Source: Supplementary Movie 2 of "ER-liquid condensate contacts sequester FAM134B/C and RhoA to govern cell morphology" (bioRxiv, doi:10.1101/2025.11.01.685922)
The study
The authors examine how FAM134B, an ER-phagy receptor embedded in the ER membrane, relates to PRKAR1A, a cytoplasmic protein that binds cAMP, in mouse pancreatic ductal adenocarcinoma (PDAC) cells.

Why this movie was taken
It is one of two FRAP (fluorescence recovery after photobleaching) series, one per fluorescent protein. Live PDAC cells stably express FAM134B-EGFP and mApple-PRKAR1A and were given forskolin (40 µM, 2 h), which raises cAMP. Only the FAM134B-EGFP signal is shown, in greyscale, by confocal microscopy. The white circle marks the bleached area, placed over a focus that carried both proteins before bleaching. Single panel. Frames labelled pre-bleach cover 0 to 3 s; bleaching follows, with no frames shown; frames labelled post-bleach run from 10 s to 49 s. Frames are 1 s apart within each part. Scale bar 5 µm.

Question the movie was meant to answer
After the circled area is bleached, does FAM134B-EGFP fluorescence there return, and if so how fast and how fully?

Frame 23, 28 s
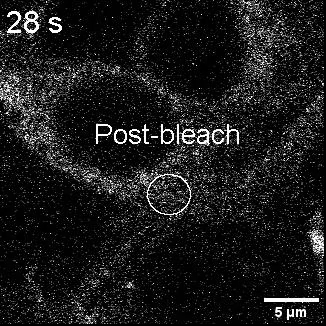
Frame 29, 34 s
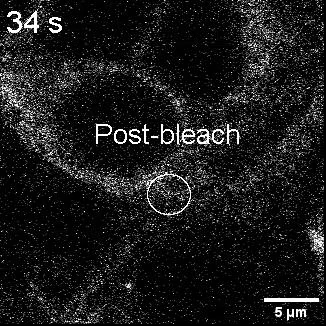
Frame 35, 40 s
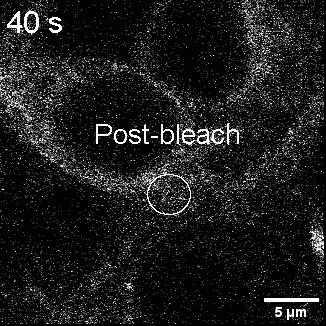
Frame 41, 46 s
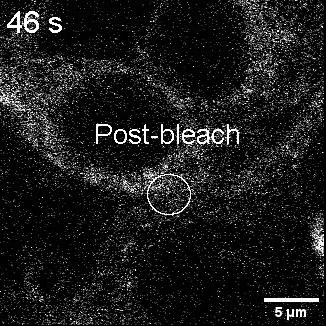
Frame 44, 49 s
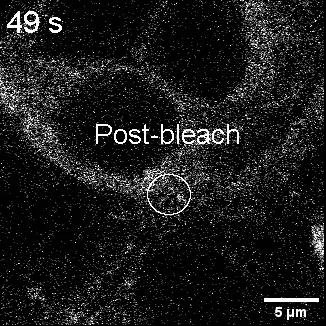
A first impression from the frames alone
A dim FAM134B spot appears late, comes and goes at nearly one site, and is brightest at the end. Frames: a weak compact spot emerges around 30 s, is clear at 31 to 33, 37 to 39 and 47 to 49 s, and almost vanishes between these episodes. It returns to within about 0.3 µm and reaches about 60% of the original focus's contrast. Inference: it may be the old focus displaced and slowly taking up unbleached receptor, an unbleached cluster entering the circle or plane, or a new cluster nucleating in freshly refilled ER. Part of the offset could come from the local ER creep of about 0.4 µm, but that does not cover the full distance. The three readings give opposite answers about exchange, so a recovery curve averaged over the whole circle could mislead.

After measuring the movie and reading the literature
A second receptor spot appears beside the bleached one
In one bleached cell region, a dimmer spot of an ER-turnover receptor became clear about 15-20 s into the recovery recording, 1.3 micrometres from the bleached cluster; it is real and more likely a separate cluster than the old one recovering, but its origin cannot be settled from this one-colour, one-plane movie.

This rests on one spot in one cell (1 of 1 FAM134B FRAP movies). The tests that would settle its origin, a second colour, a z-stack and replicates, cannot be run on these files.

FAM134B is an ER-membrane receptor that gathers into clusters where ER is sent for destruction. The authors bleached one cluster and conclude that its receptor is immobile. The first reader saw a second dim spot inside the bleached circle and asked whether it was the old cluster, an arriving one or a new one.

The spot is real. In frames 25-44 it lies 1.3 µm from the original focus, about 5 SD above ER texture. Apart from one punctum visible throughout, no unbleached ER site equals it. It exceeds threshold in 18 of 20 frames, against at most 17 and on average 3.4 at 400 random ER sites. It was not detectable before bleaching, and separates from ER in frames 21-27.

Two details need correction. Its contrast averages 36% of the original's; about 60% holds only for the last three frames. The coming and going has no frame-to-frame coherence, although scatter is above ordinary ER (p=0.004) and nearer that of the steady punctum; two single frames drop out.

Is it the old focus? Probably not. A faint remnant at the original position and the new spot are both present in frames 21-27, no path joins them, and the spot drifts against the local ER creep. Against this, the remnant is weak and fades as the spot rises (p=0.004), as a hand-over would look.

Where did it come from? I searched for an approach from the side and found none: it grows in place. Entry from another plane (about 50%) and new assembly (about 22%) look the same here. Fig. 4C's snapshot shows a second dual-colour focus not detectable in the movie's pre-bleach frames, so foci can move or leave the plane; ER sharpness gives no sign of a general focus change.

For the paper the consequence is small. The original site keeps about 10% of its contrast late, agreeing with 'very limited recovery', and the spot adds only 8-13% of the circle's late rise. A larger caveat for this movie: the whole circle goes from 54 to 32.5 and back to 52 grey levels, with ER refilling and rightward creep, so a circle average does not report the focus.

The paper neither marks nor mentions the spot. The nearest work opened, PMC8486381, shows mobile ER-phagy puncta. This is an ordinary, unreplicated event.

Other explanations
1. New cluster assembling in refilled ER (about 22%). For: absent before bleach, grows in place with no approach track, the circle's non-focus area refills from 31 to 51 grey levels. Against: n=1; plane entry looks identical; no second channel.
2. Old focus displaced and re-labelled (about 15%). For: remnant fades as the spot rises; 1 of 10 PRKAR1A tracks in Movie S1 moved more than 1 µm. Against: apparent overlap in frames 21-27, no intermediate path, drift opposite to ER creep.
3. Cluster already at that site, bleached and recovering (about 8%). Against: pre-bleach contrast there was ordinary ER.
4. ER tubule crossing or junction (about 3%). Against: compact, like the persistent punctum. ER movement alone does give half-to-half changes of similar size.
5. Noise, compression or overlay artefact (about 2%). Against: 18 of 20 frames versus a null maximum of 17; circle line masked and 9 px away.

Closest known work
Nearest: PMC8486381 (opened): small Akita ER-phagy-site puncta are mobile and travel with ER tubules; FRAP of puncta was done, including reduced recovery for the FAM134B substrate procollagen. Same: mobile ER-phagy puncta, FRAP. Differs: luminal cargo, not FAM134B; no neighbouring spot in a bleached area in the passages read.
PMC7335187 (opened): yeast Atg40 puncta brighten together with Atg8 (21 of 22 assembly events). Same: receptor puncta arise in ER over time. Differs: yeast, no bleaching of the receptor.
PMC8028312 (opened): simulated FAM134B-RHD clustering and nucleation.
PMC10247366, PMC10247384 (opened): FAM134B nano/microclusters and heteromeric clusters; no live cluster birth or FRAP in the passages read.
PMC numbers in a check seen as openings only.
Left as new: one FAM134B-EGFP punctum appearing 1.3 µm from a bleached, non-recovering focus.

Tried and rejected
Circle placed too low in the first pass, wrong site; redone. Drift in a check was contaminated by the static circle and text; replaced by masked correlation. Two scripts failed part-way and were rerun. Snapshot's neighbour focus re-emerging together with the spot: not significant (18-37% of ER sites as bright). Lateral approach track: searched, none found. Spot dominating circle-averaged recovery: rejected, about 8% of the rise over frames 35-44 and 13% over 42-44. A late-minus-early map alone does not single the spot out (z 4.7; ER movement reaches 4.8 in the opposite direction).

